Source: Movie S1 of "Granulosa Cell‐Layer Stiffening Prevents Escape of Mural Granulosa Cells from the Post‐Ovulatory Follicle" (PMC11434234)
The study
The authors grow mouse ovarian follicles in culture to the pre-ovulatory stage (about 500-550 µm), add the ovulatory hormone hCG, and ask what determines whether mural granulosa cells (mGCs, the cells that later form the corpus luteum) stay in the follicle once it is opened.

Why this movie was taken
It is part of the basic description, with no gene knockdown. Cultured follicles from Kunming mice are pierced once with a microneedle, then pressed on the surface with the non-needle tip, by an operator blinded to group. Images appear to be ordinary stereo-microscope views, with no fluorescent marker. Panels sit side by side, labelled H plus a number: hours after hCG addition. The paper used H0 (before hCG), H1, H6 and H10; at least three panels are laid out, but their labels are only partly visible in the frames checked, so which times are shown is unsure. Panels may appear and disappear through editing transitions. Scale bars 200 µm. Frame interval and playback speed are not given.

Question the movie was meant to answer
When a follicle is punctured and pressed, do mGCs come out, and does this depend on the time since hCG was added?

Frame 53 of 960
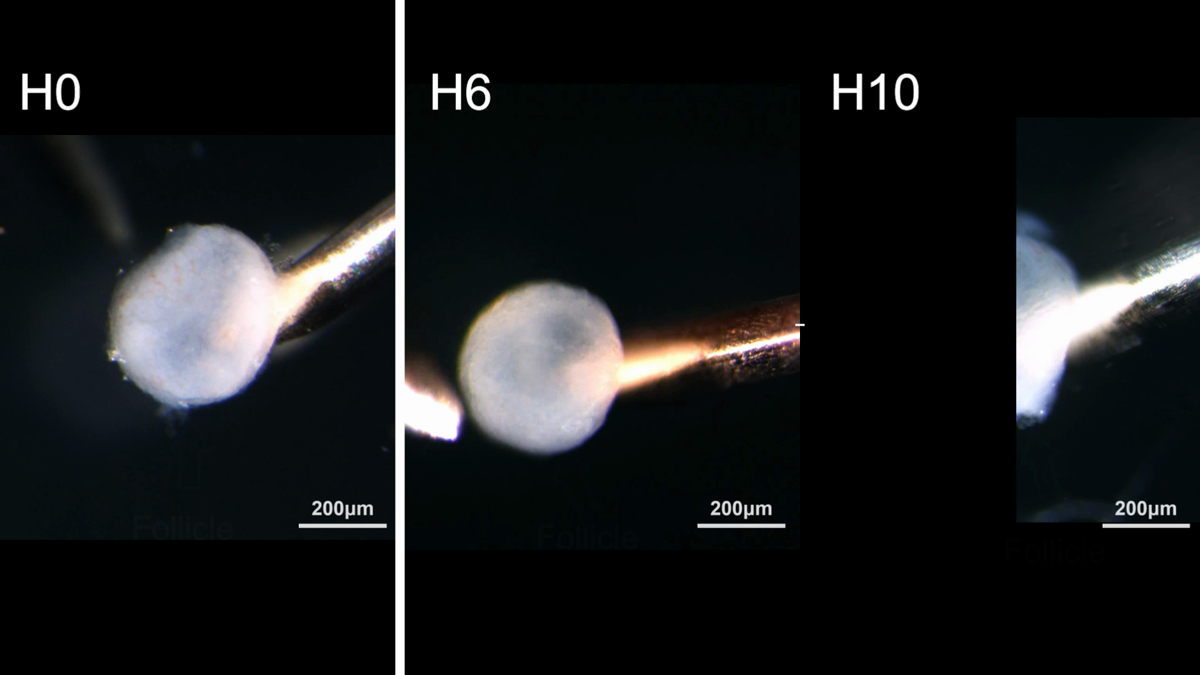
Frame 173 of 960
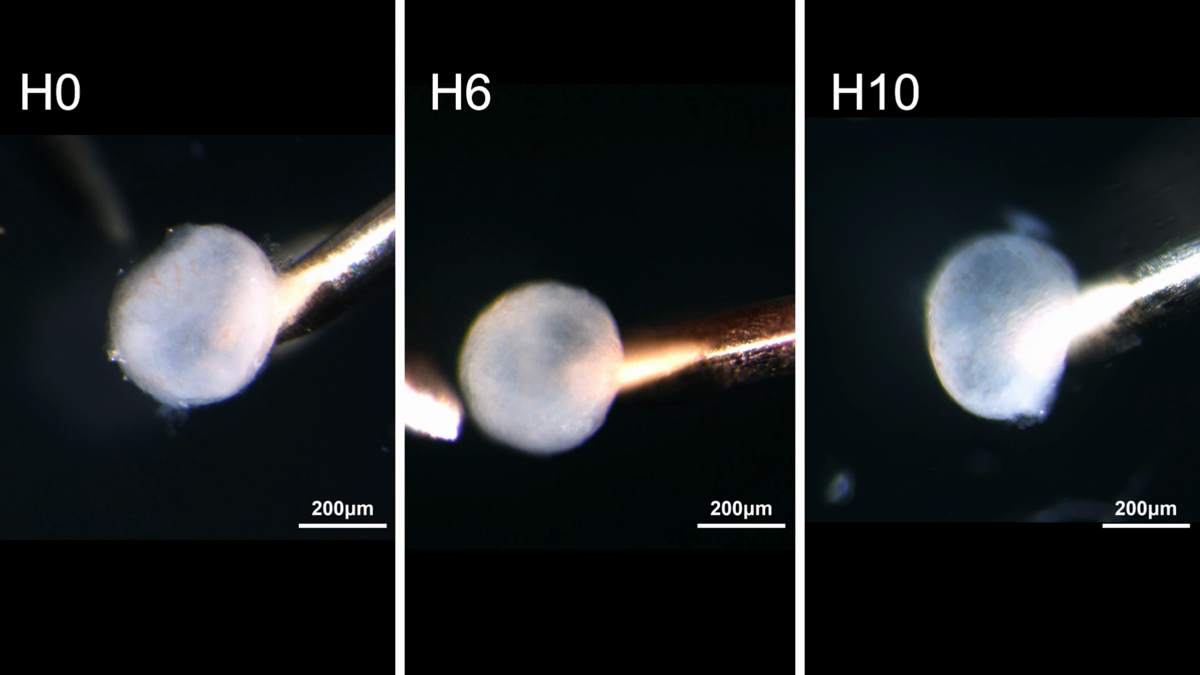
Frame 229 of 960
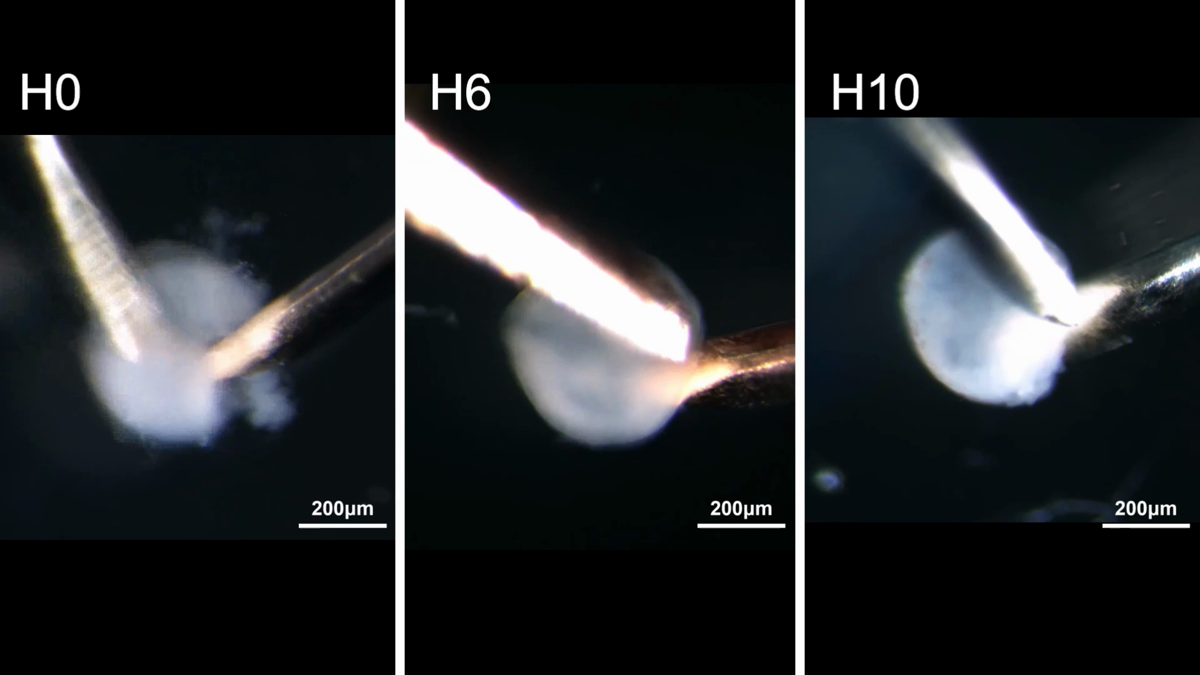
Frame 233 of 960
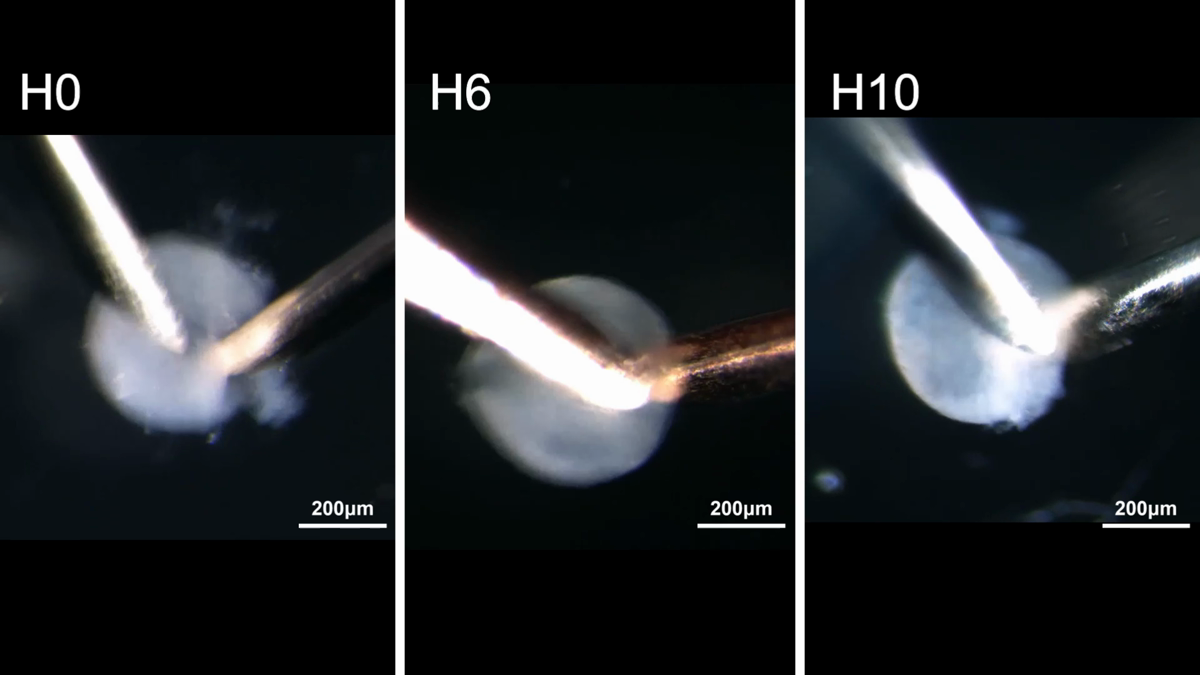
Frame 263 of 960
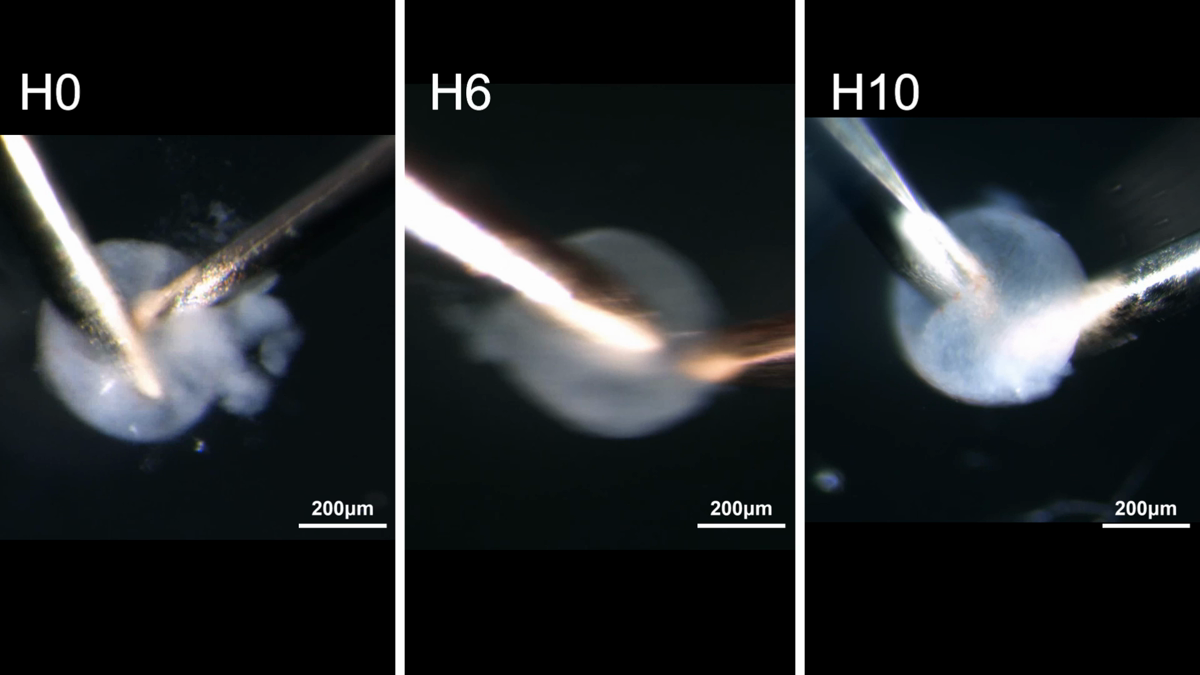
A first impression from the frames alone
H6 follicle stays wider and loses its dark central patch after pressing, as if it lost antral fluid but kept its cells. Seen: at frames 45-173 the H6 body is a compact ball with a greyer central patch. At frame 548, with the pressing tool lifted, and at 706-918, with no tools, its projected diameter looks roughly a tenth larger, the body is more even and translucent, and the patch is gone. The tissue outside is far too small to explain this. Inference: the punctured antrum may have drained, leaving a slack, flatter bag whose lining stayed in place. If so, the hole was open to fluid while mGCs were held, which would weaken the plugged-hole alternative for H6. The notes treat the widening only as flattening under load. Tilt, focus, exposure or a zoom change could mimic it.

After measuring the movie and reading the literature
Pressed follicle stays wider; fluid loss not shown
One mouse follicle (1 of 1 filmed) pierced and pressed six hours after the ovulation hormone is still about 11% wider in the last tool-free view while keeping nearly all its cells, but plain top-view footage cannot show whether its inner fluid drained or it was only squashed.

Fluid loss, the core of the first reader's inference, cannot be tested here: there is no tracer, no side view and no ruler in the last frames. What can be said is about shape, in one H6 follicle.

That follicle (1 of 1) does stay wider. Its largest inscribed circle is 157 px untouched, 176 at frame 225, 181-184 at 541-553, and 173-174 at the end with no tools; other channels and thresholds agree. Some of the widening is lost by the end. Frozen holds leave one clean 'before' view.

The step is abrupt: 159 px at frame 221, 178 at 223. A cone appears, a wisp lies free by 225 and a lobe protrudes by 233-237. The opening passed some tissue; no fluid jet is visible.

Artefacts explain this step poorly. Needle width did not rise with the body, though that ruler is good to 10% at best, and the pressing tool read wider later, perhaps because it was inserted further. Rolling an unchanged ellipsoid cannot lift the short axis above about 170-174 px, yet it reached 178-183. Brightness fell at 225 while brightness times area changed about 3%, consistent with thinner tissue; at 549 the product is about 15% lower, under changed lighting.

The patch claim is weaker. Grey patches persist at 223-225 and fade only modestly later (0.74 to 0.77-0.80).

Geometry leaves the cause open: 12% widening needs 2.2% more surface at constant volume, or 4% volume loss at constant surface. A squashed, still-full follicle would look alike. Nor is the patch a dependable antrum marker: the S6 control goes from bright centre to dark hollow.

Elsewhere, 2 of 2 testable si-Control follicles widened (+18%, about +6%), with rolling and zoom not excluded. H10 goes against a simple link with retention: cells kept, only +2 to +3% at the end. None of 3 cell-losing bodies widened at the end (H0 -2%; si-TLN1 -3 to -6%; si-VCL+TLN1 about -4 to -11%). These are single follicles, so no group claim is made.

Source Figs 1, 3 and 5 show end states, and the text and supplement passages read score cell release, not fluid or post-press shape. Nearest known is PMC11567896, where dextran leaves the follicle before cells during natural rupture. What remains new is only persistent widening in a pressed, cell-retaining H6 follicle. The plugged-hole alternative is weakened slightly, by the extruded lobe rather than the widening. Dextran in the antrum, or a side view, would decide.

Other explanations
(1) Plastic squash or wall tearing with fluid retained or redistributed, about 40%. For: needs only about 2% more surface. Against: an opened, repeatedly pressed antrum would be expected to leak (inference).
(2) Zoom or rescaling, about 5% at 221-223, about 10% for the last held frames. For: pressing-tool width at the panel edge reads about 58-79 px at 187-221 and 90-102 at 265-301. Against: the tool is inserted further, so a thicker part of its taper may be read; needle width does not rise. Needle readings scatter (56-85 at 225; contaminated by the body from 541), so this ruler is good to about 10% at best and absent at the end.
(3) Rolling of a non-spherical body, about 10% as sole cause; disfavoured by the axis bound for main H6, which assumes an ellipsoid. Against the bound's margin: only a few percent in the final view. Not excluded for S5 and S6.
(4) Focus or exposure enlarging the outline, under 5% as sole cause: the growth survives all three settings.
(5) Patch fading as a lighting, focus or viewing effect: about 50% for that component.

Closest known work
Nearest: PMC11567896 (opened by keyword passages). With fluorescent dextran in the antrum of isolated mouse follicles, dextran leaks between wall cells about 64 min before egg release; cumulus cells burst out about 20 min before. Same: fluid leaves before cells. Differs: natural rupture with a tracer; no needle or pressing. Left as new: only persistent widening of a pierced, pressed H6 follicle that kept its cells, with the fluid part untested.
PMC12744267 (opened by keyword passages): pressure rises by 4 h after hCG and stays raised to 11 h; antrum expands; leakage at a 1-3 µm puncture is considered and thought unlikely. Same: punctured mouse antral follicles after hCG. Differs: tiny hole, no pressing, no before/after width.
PMC11434234 (source, opened): same experiment, scores cells only.

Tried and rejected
Equivalent diameter as main measure: inflated by needle and lobes. Scale bar as ruler: fixed overlay. Pressing-tool width as zoom ruler: varies with insertion and depth, and its rise goes against constant zoom if taken at face value. First needle-width thresholds were inconsistent. Frozen frames as replicates. Patch contrast as antrum marker (S6 control). Crop-truncated values in a check dropped: S6 control frame 255 (206 px), S5 control frame 261 (222 px), si-VCL+TLN1 frames 281 and 335 (180, 175 px). Four literature searches showed no title or abstract on post-press widening.

